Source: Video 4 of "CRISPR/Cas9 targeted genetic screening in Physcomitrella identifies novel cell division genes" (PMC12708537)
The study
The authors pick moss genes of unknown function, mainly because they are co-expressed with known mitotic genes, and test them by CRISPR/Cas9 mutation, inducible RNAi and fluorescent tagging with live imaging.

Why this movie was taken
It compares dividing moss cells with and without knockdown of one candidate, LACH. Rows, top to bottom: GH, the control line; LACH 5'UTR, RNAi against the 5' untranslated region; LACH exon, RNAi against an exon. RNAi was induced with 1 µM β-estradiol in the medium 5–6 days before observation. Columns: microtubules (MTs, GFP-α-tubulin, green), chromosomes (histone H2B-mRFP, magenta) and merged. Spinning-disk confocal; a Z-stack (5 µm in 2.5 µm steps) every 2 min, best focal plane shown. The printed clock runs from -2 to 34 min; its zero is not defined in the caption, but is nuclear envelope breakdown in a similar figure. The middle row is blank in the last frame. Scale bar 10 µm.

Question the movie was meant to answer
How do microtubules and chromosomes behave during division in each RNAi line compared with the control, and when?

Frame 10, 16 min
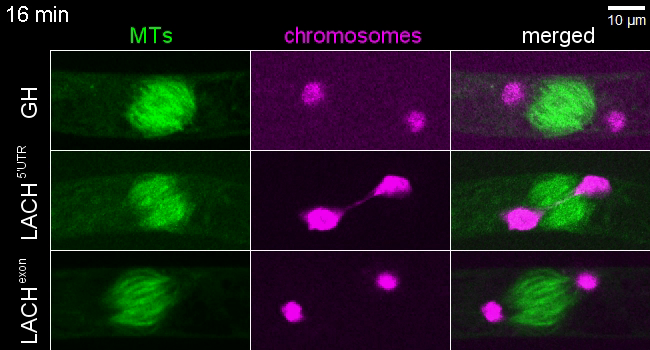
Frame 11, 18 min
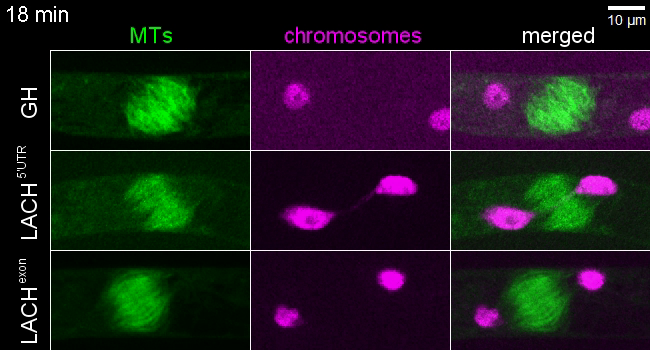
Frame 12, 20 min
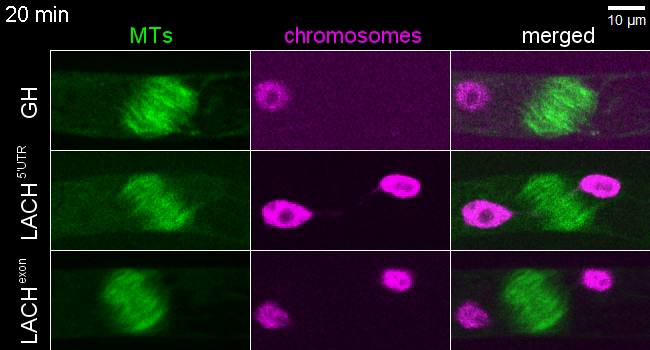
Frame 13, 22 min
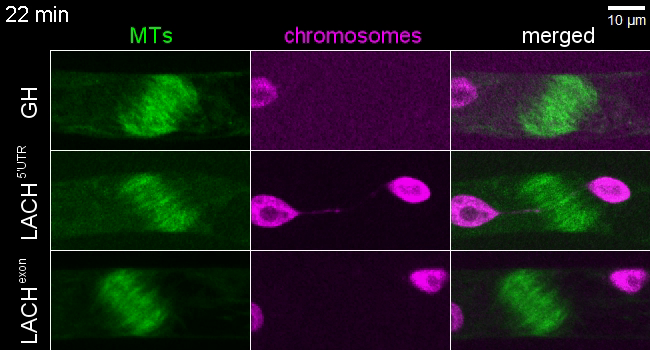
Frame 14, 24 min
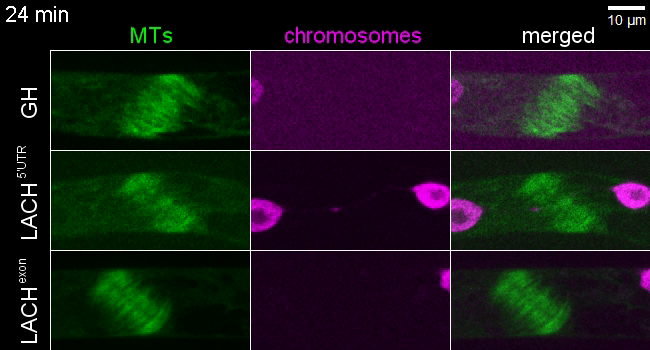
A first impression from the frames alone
The tethered daughter nucleus makes its migration jump late relative to its own anaphase. Seen: in all three cells one daughter makes an abrupt step of roughly 6-8 µm in one interval: control 16-18 min, exon 20-22 min, 5'UTR 22-24 min. Relative to the first frame with separated daughters, the jump has finished after about 8 min in the control and exon cells but about 12 min in the bridged cell. Before it, from 16 to 22 min, this 5'UTR nucleus moved only about 4-5 µm while its sister moved about 14 µm. The jump coincides with fading of the bright stretch of tether. Inference: the bridge may hold back one nucleus until it yields, so the tether would act as a brake on nuclear transport. The notes used total separation, which hides this asymmetry.

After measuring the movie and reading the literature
Nucleus on a DNA thread leaves late
In the only moss cell seen here whose two new nuclei stayed joined by a thread of chromatin (1 of 1), one nucleus set off 2-4 minutes later than its counterparts in two other cells, but its equally stretched sister did not leave late, so the movie cannot show that the thread held it back.

The tests that would decide this, many bridged and unbridged cells of one line and cutting the thread, cannot be run here; the movie holds 1 bridged cell and 2 comparison cells, and the other four movies hold no bridged cell.

After moss mitosis the daughter nuclei pause beside the phragmoplast and then run into their new cells. The claim is that in a LACH 5'UTR knockdown cell one run starts late because a chromatin thread holds the nucleus.

The lateness is real in this cell. The right-hand nuclei of the control and exon cells take their first large step (at least 6.5, and 8.5 µm) 6-8 min after the first separated frame; the bridged cell's does so at 10-12 min (6.2 µm, clipped), after a 2.8 µm step. The excess is 2-4 min, perhaps less, as its first anaphase frame looks younger. Against phragmoplast emptying the gap is wider: the step ends 10, 8 and, in the bridged cell, 2 min before. Drift is excluded. The 'jump' is an onset: nuclei keep running and leave the field.

The cause is untested and the signs are mixed. For a brake: both tethered nuclei are stretched (aspect ratio 1.6-2.05 against 1.02-1.45), as in bridged human nuclei under tension; both sit nearer the plane in the first 4 min; and the thread is straight at 14-16 min. Against: the sister, stretched as much, is not late from 6 min on. The bright stretch that fades at the jump is on the sister's side. The late nucleus's half had thinned about seven-fold by 20 min; during the jump its mean falls 40%, but its sum only 11%, as stretching would give. That half stays detectable, with gaps, at 22 and 24 min and is mostly lost by 26, so a break near departure is neither shown nor excluded. At 20-24 min the thread lies about 3 µm off a straight line between nuclei, so a brake then needs an anchor near the plane.

In 3 of 3 unbridged cyr1cyr2 cells the right-hand nucleus made no fast departure while tracked (about 10, 44 and 22 min). They are cytokinesis mutants, so they show only that a slow nucleus does not require a bridge.

The paper scores chromosome defects and mitotic duration, not migration; Fig. 4C stops at 20 min for this cell, and the supplement text adds nothing. Earlier moss work links lagging chromosomes to cytokinesis failure. What is left as new is one unreplicated case. I put variation at about 58% and a brake at about 32%.

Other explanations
(1) The thread as a brake, about 32%. For: both nuclei elongated (AR 1.6-2.05, against 1.02-1.34 in control and 1.15-1.45 in exon for unclipped daughters from +2); both nearer the plane early; straight thread at 14-16 min; a kink near the plane at 20-24 that could be an anchor, allowing unequal load; right-nucleus AR 1.77, 1.67, 1.35 as it leaves (last value clipped); right-half mean falls during the jump and is mostly gone by 26 min. Against: sister not late after +6; most thinning came before departure; summed signal nearly kept across the jump; right half still partly detectable at 24 min.
(2) Local geometry (nucleus beside the upper wall, vacuole, oblique spindle) or altered nuclear content delays transport, about 7%. Position is visible; cause untested.
(3) Measurement artefact as the full cause, about 3%. Anaphase alignment and clipping shorten the delay but do not erase it; inner edges agree. Saturated H2B display and best-plane selection limit all thread intensities.

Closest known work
Nearest opened: PMC12528419 (passages read): human daughter nuclei joined by chromatin bridges are elongated along the bridge and under tension. Same stretched-nucleus sign; differs in organism and actin/LINC mechanism, and no migration timing in those passages.
PMC6433463 (passages read): P. patens kinetochore RNAi; lagging chromosomes for several minutes lead to cytokinesis failure, called when a nucleus moves without restraint of the cell plate. Same organism and defect class; no thread delaying one nucleus in those passages.
PMC8298521 (passages read): cites Yamada and Goshima 2018 for KCH kinesins in moss nuclear positioning; that paper was not found by search and not read.
PMC12940321 (not opened, abstract only): actin patches stabilise bridges.
Left as new: one unreplicated case of stretched, bridged plant nuclei with a late start of one. Searches returned no bridge delaying nuclear migration in a plant, but the index is limited.

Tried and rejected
Stage drift: rejected. Whole-cell slowness: rejected, phragmoplast emptying is not late. Fading of the bright stretch as the release event: rejected, it is the other half. Unbroken thread throughout: not established, gaps at 20 and 24 min and mostly lost by 26. Citrine control in Video 3 as timing control: its nucleus can be followed only from 24 min, already about 20 µm from the plane; automatic detection failed earlier. Video 5 has no nuclear marker.

